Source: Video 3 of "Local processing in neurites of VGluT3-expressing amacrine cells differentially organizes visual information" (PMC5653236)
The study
The authors use two-photon calcium imaging in isolated, flat-mounted mouse retinas to ask how visual information is organized across the neurites of VG3-ACs, retinal interneurons whose processes form a dense plexus in the inner plexiform layer (IPL).

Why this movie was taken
It is an example recording from the motion experiments. VG3-Cre:Ai148 mice express the calcium indicator GCaMP6f (shown in grayscale, brighter when calcium rises) mostly in VG3-ACs. Left panel: the visual stimulus, square-wave gratings (bars 50 µm wide) in a center (150 µm diameter) and a surround, separated by a gray annulus; the gratings move separately or together, each motion lasting 0.5 s with 1.5 s between motions. The red box marks the scan region; scale bar 100 µm. Right panel: GCaMP6f signal at 55% IPL depth, acquired at 9.5 Hz; scale bar 5 µm. Bottom right: average normalized trace of regions of interest, time bar 2 s. Playback is 1.25 times faster than acquisition.

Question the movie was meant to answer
Does calcium in VG3-AC neurites change during grating motion, and does it depend on which part of the grating moves?

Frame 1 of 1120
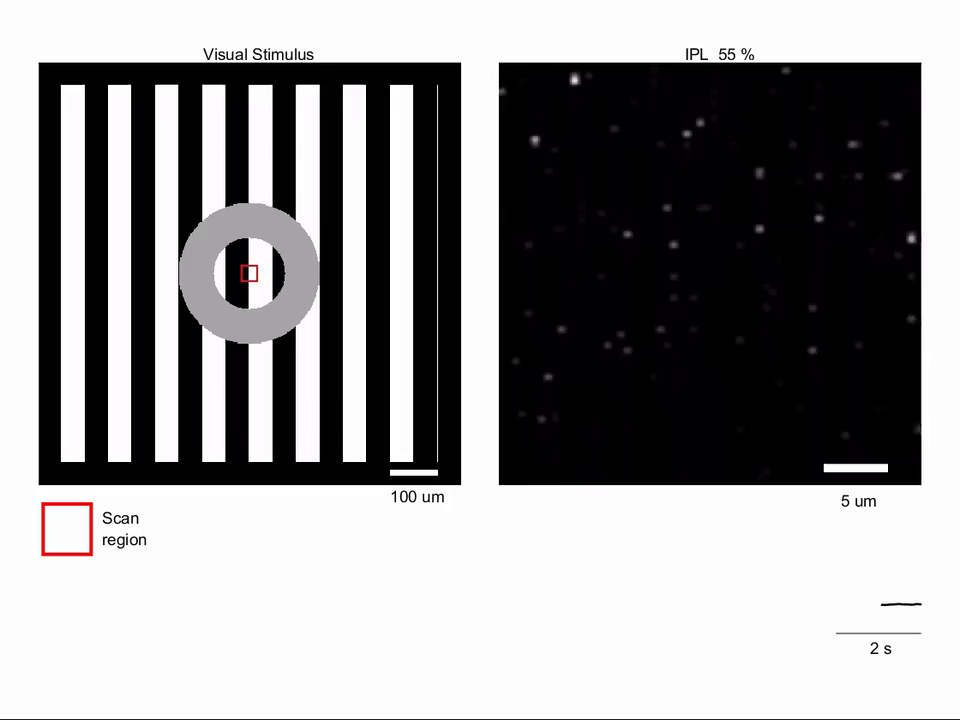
VG3-ACs are axonless interneurons whose neurites both receive and send signals: bipolar cells excite them with glutamate, other amacrine cells inhibit them, and the same processes release glutamate and glycine onto partners that include retinal ganglion cells. Depolarization opens voltage-gated calcium channels, and calcium triggers release, so GCaMP6f here reports activity close to the output, though with a lag and smoothing. At 55% depth the plexus lies near the middle of the IPL, where OFF and ON bipolar inputs meet; earlier recordings found that VG3-ACs depolarize to both light increments and decrements and are suppressed by large stimuli. The gratings probe this balance: moving bars in the center should drive local bipolar cells, whereas surround motion may recruit inhibition arriving from farther away.

The neurites now appear to be at rest. GCaMP6f shows only scattered, mostly dim puncta, and the short average trace is flat, consistent with low calcium under a pattern that is presumably stationary. The puncta are probably varicosities or neurite cross-sections with more indicator or resting calcium; the dark space between them need not lack VG3-AC processes. The scanned patch, roughly 33 µm wide, lies wholly within the center and straddles a bar edge, so any surround effect must reach it laterally.

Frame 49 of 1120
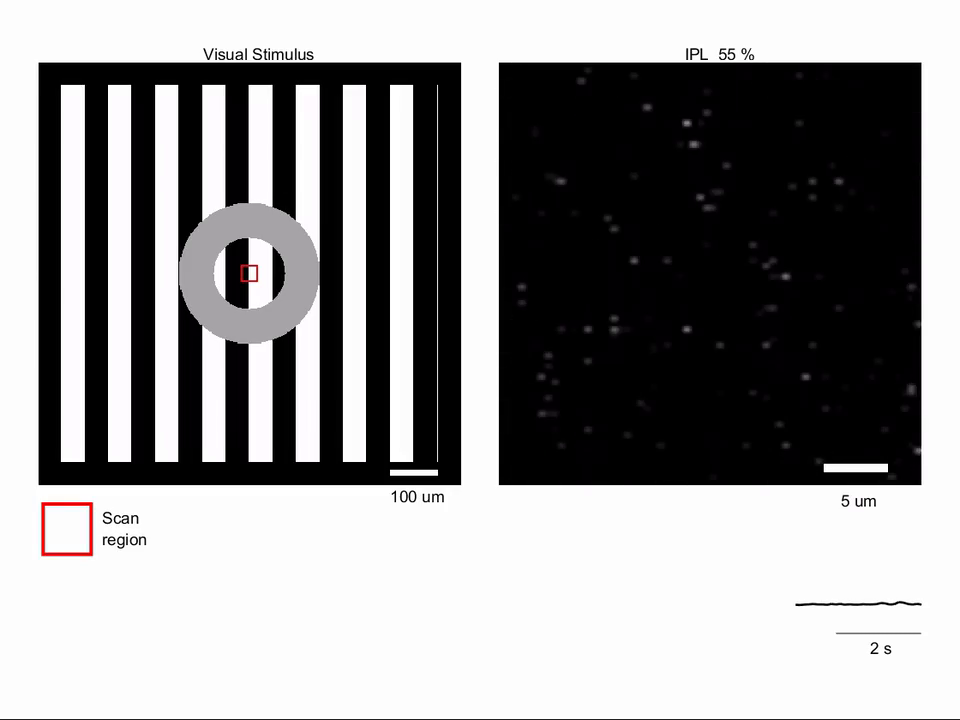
The VG3-AC neurites stay at rest for these roughly 2 s. The bars hold the same position throughout, and the average trace remains nearly flat, with only a tiny late ripple that does not stand out as a response. A stationary grating keeps local contrast constant, so bipolar cells have no new light increments or decrements to signal. Their glutamate release onto VG3-ACs is probably low and steady, leaving voltage-gated calcium channels mostly closed.

Most puncta appear at different places from one moment to the next, as expected when dim, resting GCaMP6f yields only a few detected photons per scan. A single moment therefore does not map the neurites. Added up over the 2 s, however, the detections do not fall at random but collect along strands and at spots, which are probably the neurites and their varicosities. A small group near one edge of the patch brightens repeatedly and then fades; this could be a spontaneous calcium rise in a single neurite, but noise is not excluded. This quiet period provides the baseline for judging motion responses.

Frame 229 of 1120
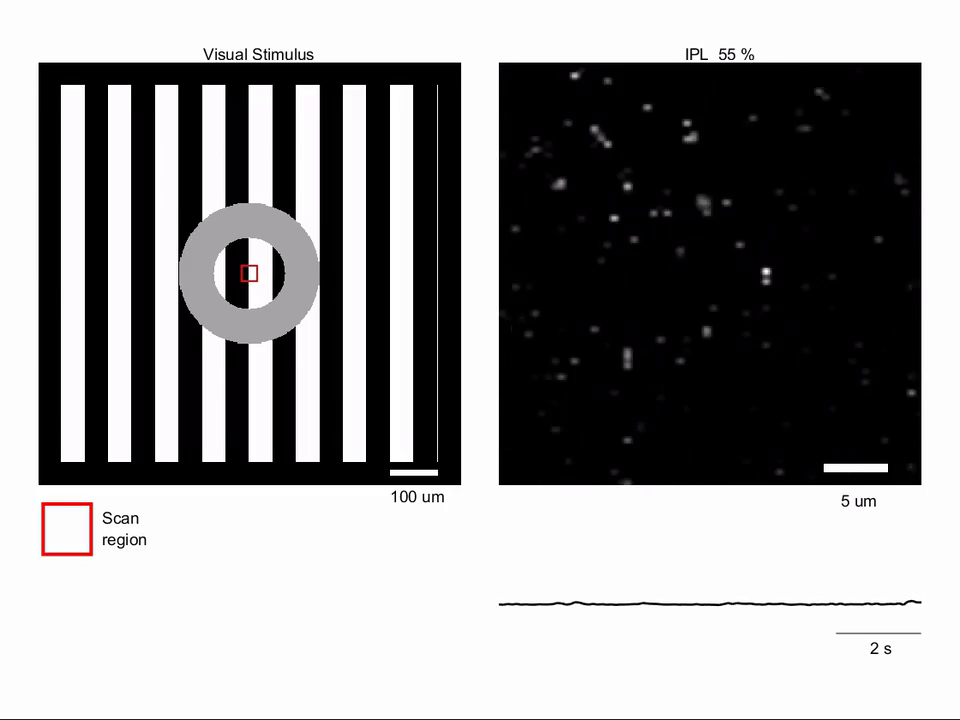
Several VG3-AC neurite sites show a brief calcium rise at the end of an otherwise quiet interval. Until shortly before the current frame, GCaMP6f gave only scattered flicker and the average trace stayed nearly flat. Then a handful of puncta a few micrometres apart brightened together. Most of these dimmed within roughly a quarter second, but several remain detectable at the same places, so they are probably real varicosities or neurite segments, unlike the shifting resting puncta. The average trace lifts only slightly, though clearly more than in its earlier ripples, and the rest of the patch stays dark, so the activity is confined to a few sites.

The displayed grating has not visibly moved, so this cannot be called a motion response. The near-simultaneous onset suggests shared depolarization, perhaps from spontaneous bipolar glutamate release or spread within one cell's neurites, opening calcium channels. Alternatively, the displayed stimulus may lag the recording slightly. The quick dimming fits calcium clearance and GCaMP6f's fast decay.

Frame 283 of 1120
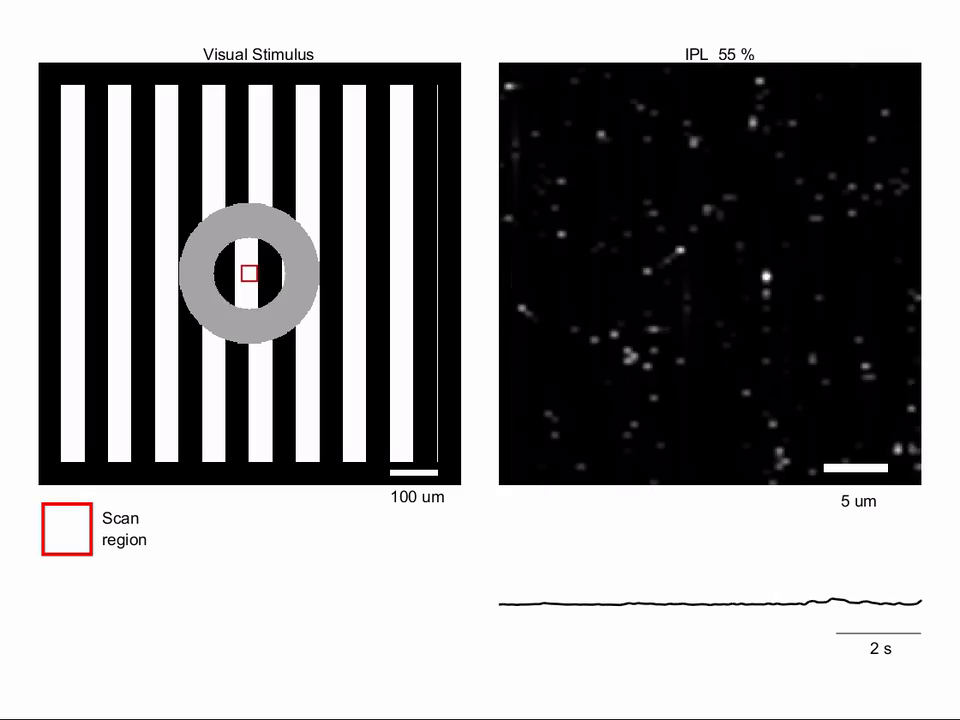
A few VG3-AC neurite sites are active around the time center and surround move together, and a separate calcium rise begins once the center moves alone. The same handful of sites that flickered before any bar moved brighten again, more strongly, as the joint motion starts, then fade within roughly a second of the bars stopping. A faint strand links two of them, so they may belong to one cell. The rest of the plexus stays dark and the average trace makes only a small hump.

This hump is doubtful as a joint-motion response. Its first part preceded the displayed motion by about 0.4 s, and its second part begins within about 0.1 s of it. A spontaneous depolarization of one cell or branch fits better, although joint motion may have added to it.

Now the center bars have shifted while the surround holds still. One earlier site is bright again, other puncta are appearing, and the trace is turning upward. This rise follows the shift, so the displayed bars are unlikely to lag the recording. Bars crossing the patch change local luminance, so bipolar cells probably release glutamate and depolarize the neurites. The size of this response cannot yet be compared.

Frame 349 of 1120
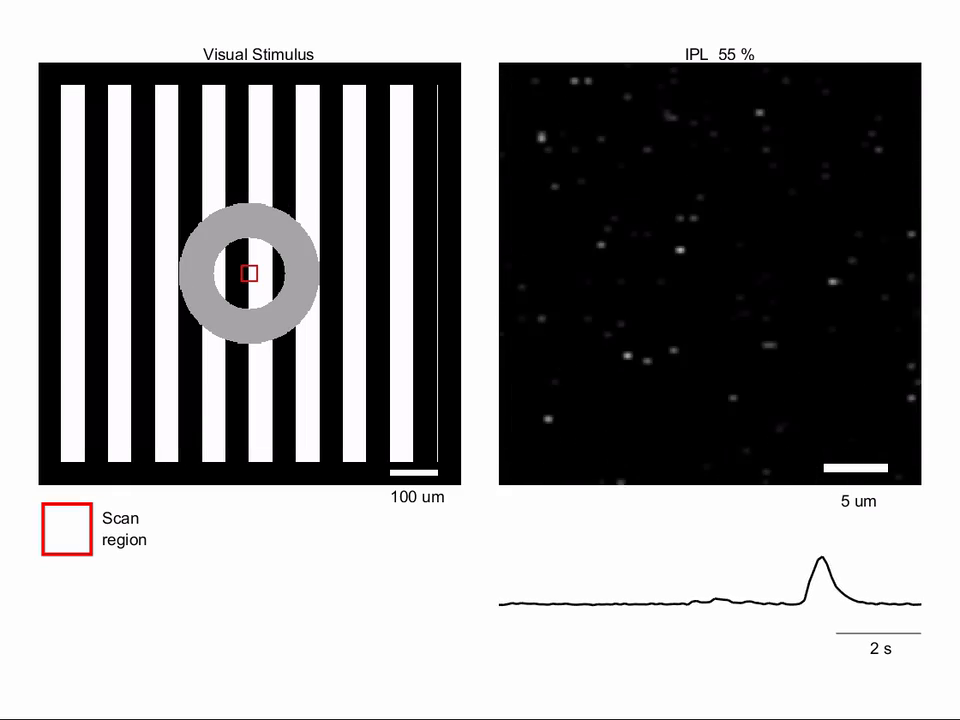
The VG3-AC neurites respond strongly to center motion alone, and stay quiet when only the surround moves. During and just after center motion many sites across the patch brighten together, and the average trace climbs for about 0.5 s, to roughly nine times the small hump seen around the joint motion. Calcium then returns to baseline within about 1 s of the peak, with a few sites near the edge fading last. Later the surround bars shift while the center holds still, and the trace remains flat for most of the next second.

Local bipolar glutamate therefore probably drives the calcium entry. Joint motion moves the center too, so its weak or absent response implies suppression by the moving surround, likely through widefield amacrine inhibition of bipolar terminals, VG3-AC neurites or both. Adaptation is an unlikely cause, since joint motion came first. Surround inhibition alone could go unseen because resting calcium is already low; in voltage recordings, VG3-ACs hyperpolarize to both joint and surround motion (PMC4467229). These are single presentations, but they fit neurites that favor local over global motion.

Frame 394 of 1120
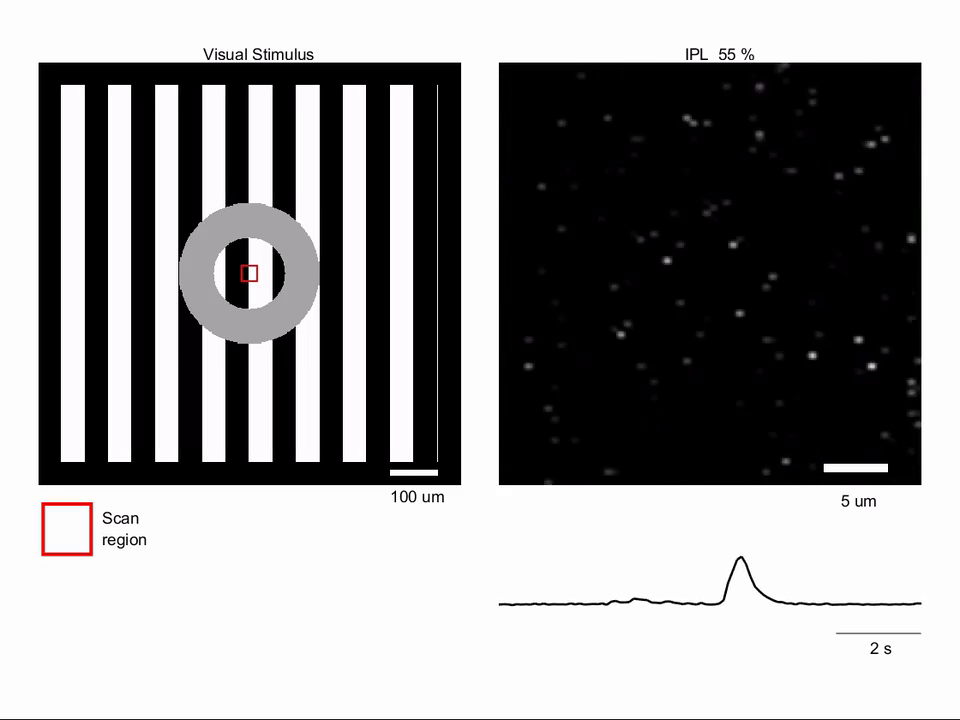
The VG3-AC neurites give no measurable average calcium response as center and surround move together again. Partway through this roughly 2 s interval, both sets of bars shift in step, a bright and then a dark bar cover the whole scanned patch, and the bars then return to their resting phase. The average trace stays flat throughout and for about half a second after the shift, whereas center motion alone had already produced a steep rise by then. Somewhat more puncta are lit at the end, but they do not clearly exceed resting flicker, so a weak late response remains possible.

The patch itself went through large luminance changes of both signs, so local contrast change is not enough to raise calcium across the plexus. This strengthens the case for surround suppression, probably by widefield amacrine cells that limit bipolar glutamate release or shunt the neurites directly. Because this joint motion followed center motion, some adaptation could add to it, but most of the plexus was already silent in the first joint round, which argues against adaptation as the main cause.

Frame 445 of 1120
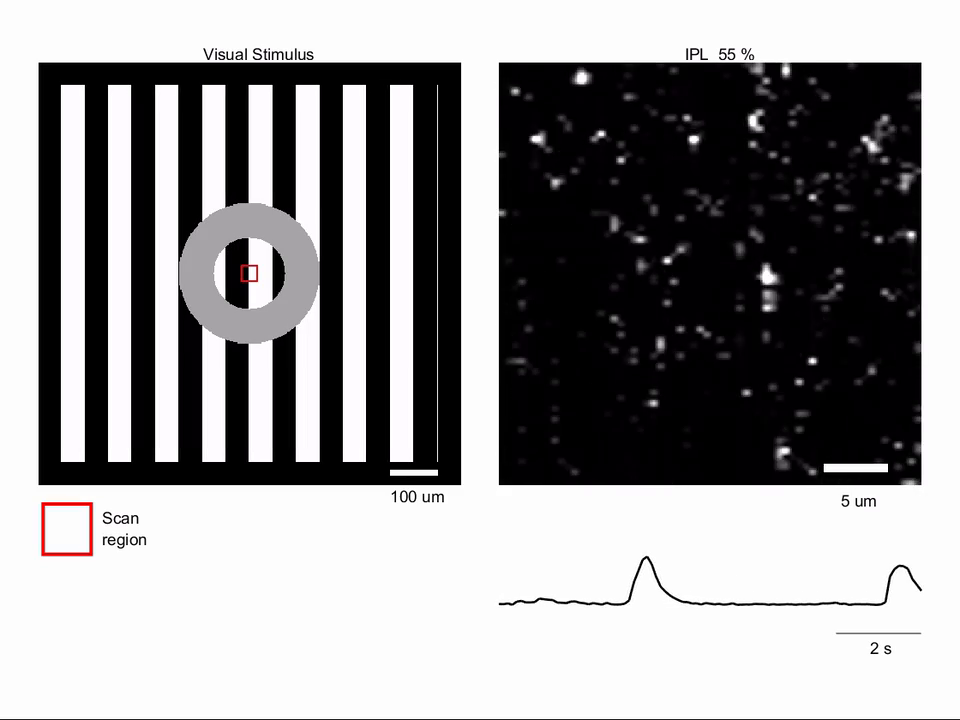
The VG3-AC neurites give a second large, synchronized calcium response when the center moves alone again, after more than a second of quiet. The center bars shift while the surround holds still, and about 0.3 s after the shift begins many sites across the patch brighten together, some strung in rows that probably trace neurites. The average trace reaches about 80% of the first center-motion peak. It climbs steeply within roughly 0.2 s, holds briefly, then loses over half its height by the end of the interval as most sites dim; a few bright ones outlast the rest.

Such shared onset suggests strong bipolar glutamate drive opening calcium channels across the plexus. The falling phase probably combines channel closure as that drive ends, calcium clearance and indicator decay.

The plexus had been silent through joint motion about 2 s earlier, although the center bars crossed the same patch. This quick return of a strong response shows that the neurites and their bipolar inputs had not adapted into silence, so surround suppression remains the better explanation for the quiet joint round.

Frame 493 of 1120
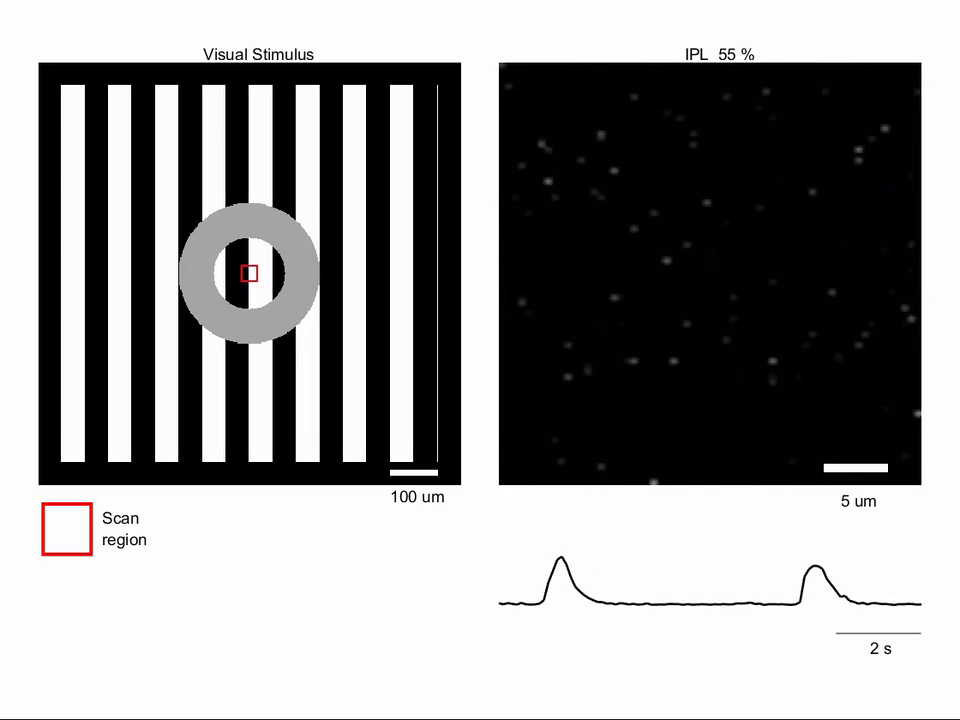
The VG3-AC neurites return to rest, then stay silent while the surround moves alone. Calcium falls to baseline about 0.8 s after the peak, with a slight shoulder on the way down; a small cluster near one edge of the patch outlasts the rest, then fades too. These sites probably received longer drive or clear calcium more slowly.

The surround bars then shift and return while the center bars hold still, and the average trace stays flat for most of the next second, with only resting flicker in the patch. This repeats the earlier surround result, so bipolar cells outside the center evidently do not excite these neurites enough to raise calcium. Any inhibition the surround recruits would be hidden, because calcium is already low.

The order of events is now repeating: joint motion, center motion and surround motion follow one another about 2 s apart, and the two center-motion peaks lie about 6 s apart. Only the center step raises calcium across the plexus both times, so the response follows the stimulus and not a free-running rhythm of the cells.

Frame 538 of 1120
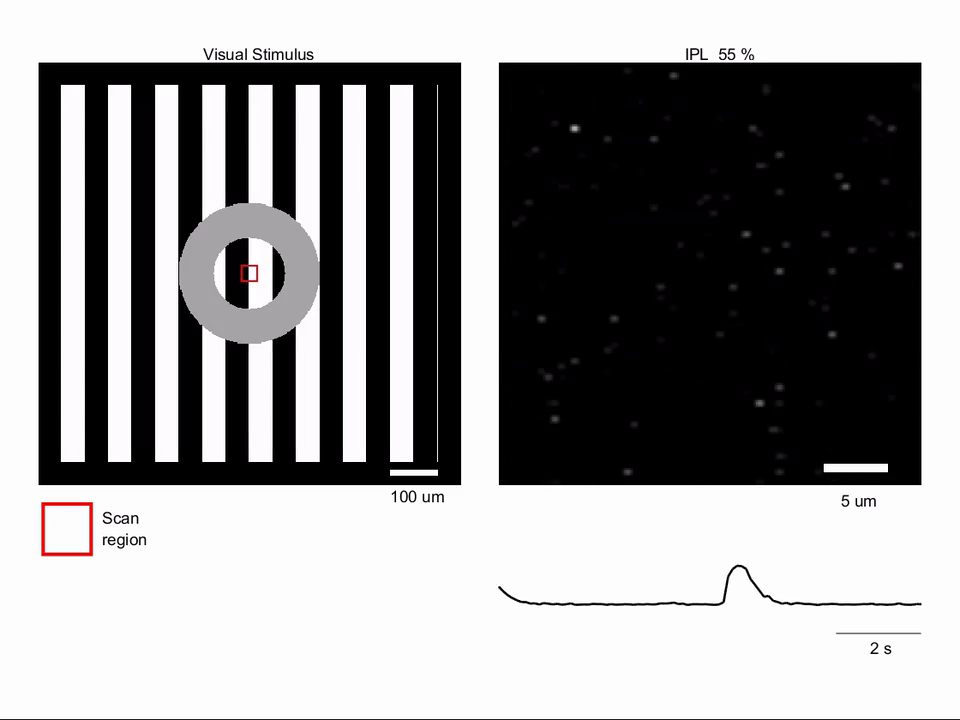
The VG3-AC neurites stay silent through a third round of joint motion. Midway through this roughly 1.8 s interval, center and surround bars shift in step and return. GCaMP6f shows only resting flicker, including a few brighter puncta that do not persist, and the average trace stays flat before the shift and for about 0.7 s after the bars return. Both center responses were already near or past their peaks by that delay, so a modest offset between displayed and actual motion could not hide a response of that size.

A bright and then a dark bar cover the whole patch during this shift, just as in the previous joint round. The patch therefore sees both contrast polarities, and the silence is unlikely to reflect a preference for one of them. Surround motion probably recruits widefield amacrine inhibition that cancels bipolar drive, keeping calcium channels mostly closed. Whether it acts on bipolar terminals or on the neurites cannot be told from calcium alone; voltage-clamp recordings found both pre- and postsynaptic surround inhibition (PMC4467229). If the repeating order holds, center motion comes next and should restore the response.

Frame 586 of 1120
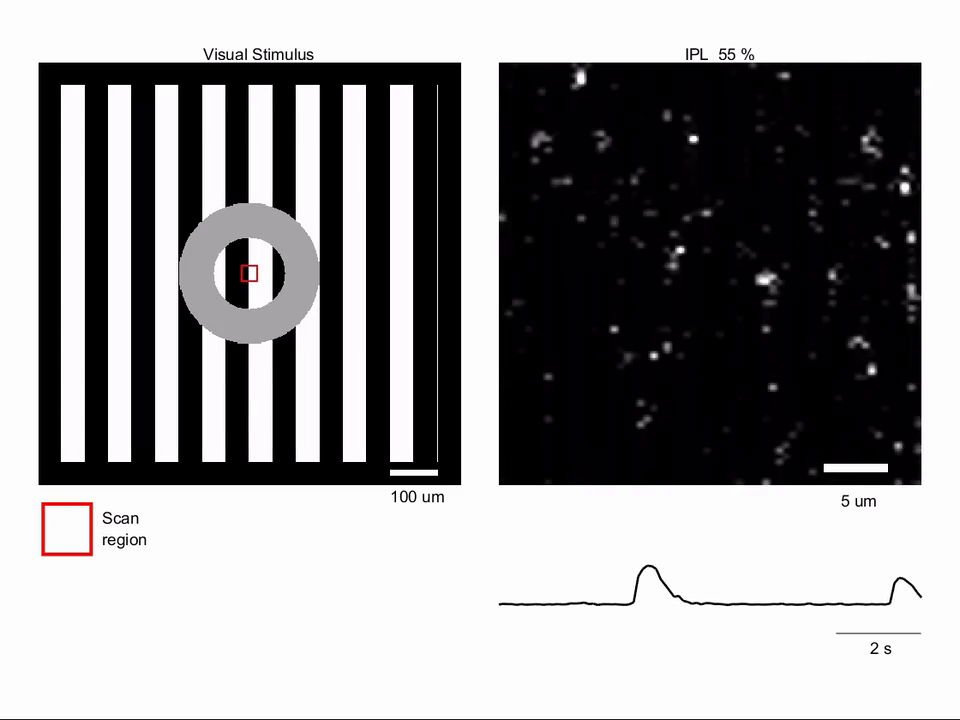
The VG3-AC neurites answer center motion again, after about 1 s more of rest. The center bars shift while the surround holds still, and puncta and short neurite segments then brighten together across the patch, the average trace peaking within about 0.3 s of its onset. Calcium has already lost well over half of that rise about 0.4 s after the peak, with the central cluster and sites along one edge among those still bright. Bipolar glutamate probably opens calcium channels across the plexus, and calcium is cleared once that drive stops.

This peak comes about 6 s after the previous one, so each of the three center motions so far has evoked a large response. The neurites were thus capable of responding throughout, making fatigue a poor explanation for their silence during joint motion; surround suppression fits better.

The peak is only about two thirds of the last, itself smaller than the first. The bars pass through the same displayed positions each time, so a different bar phase does not explain the decline. Synaptic depression, calcium channel inactivation or indicator bleaching could contribute.

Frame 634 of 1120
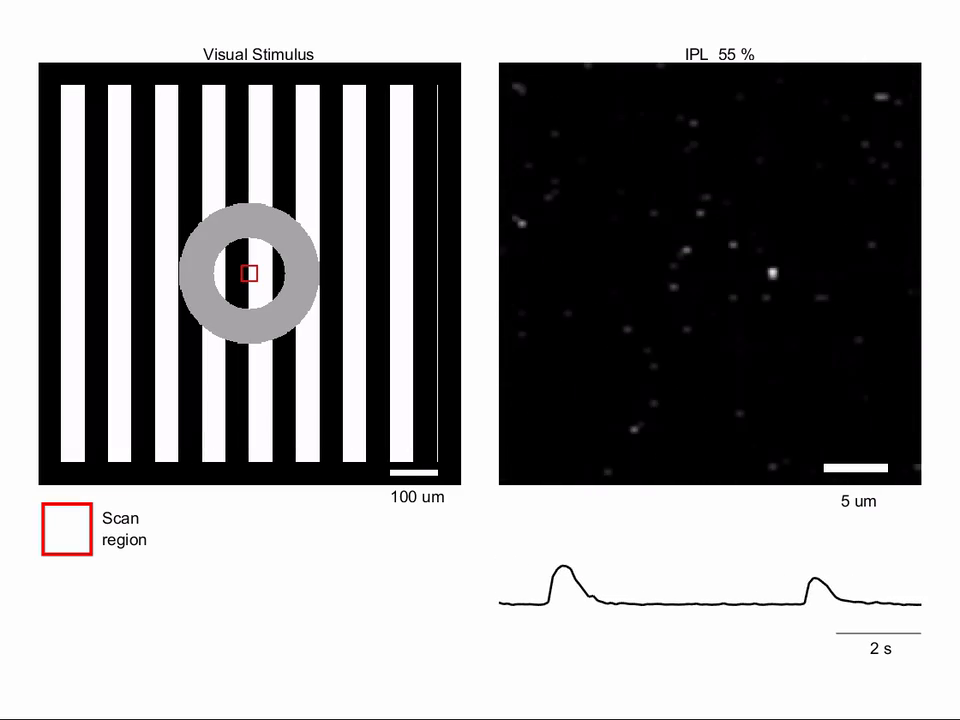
The VG3-AC neurites clear their calcium load and then stay quiet through a third round of surround-only motion. The average trace drops steeply, then approaches baseline along a shallow tail, settling a little over 1 s after the peak. Sites near one edge of the patch are again among the last to dim. The fast phase probably reflects channel closure as bipolar drive ends, the tail slower extrusion or buffering plus GCaMP6f decay.

The surround bars later shift and return while the center holds still, and the trace shows no response over the following 0.7 s or so, by which time center motion had already evoked its peak. Distant motion again fails to excite these neurites measurably.

One punctum in the central cluster is bright now, as it was intermittently during the decay. It is probably a real varicosity with more indicator or higher resting calcium, but a lone site does not amount to a surround response.

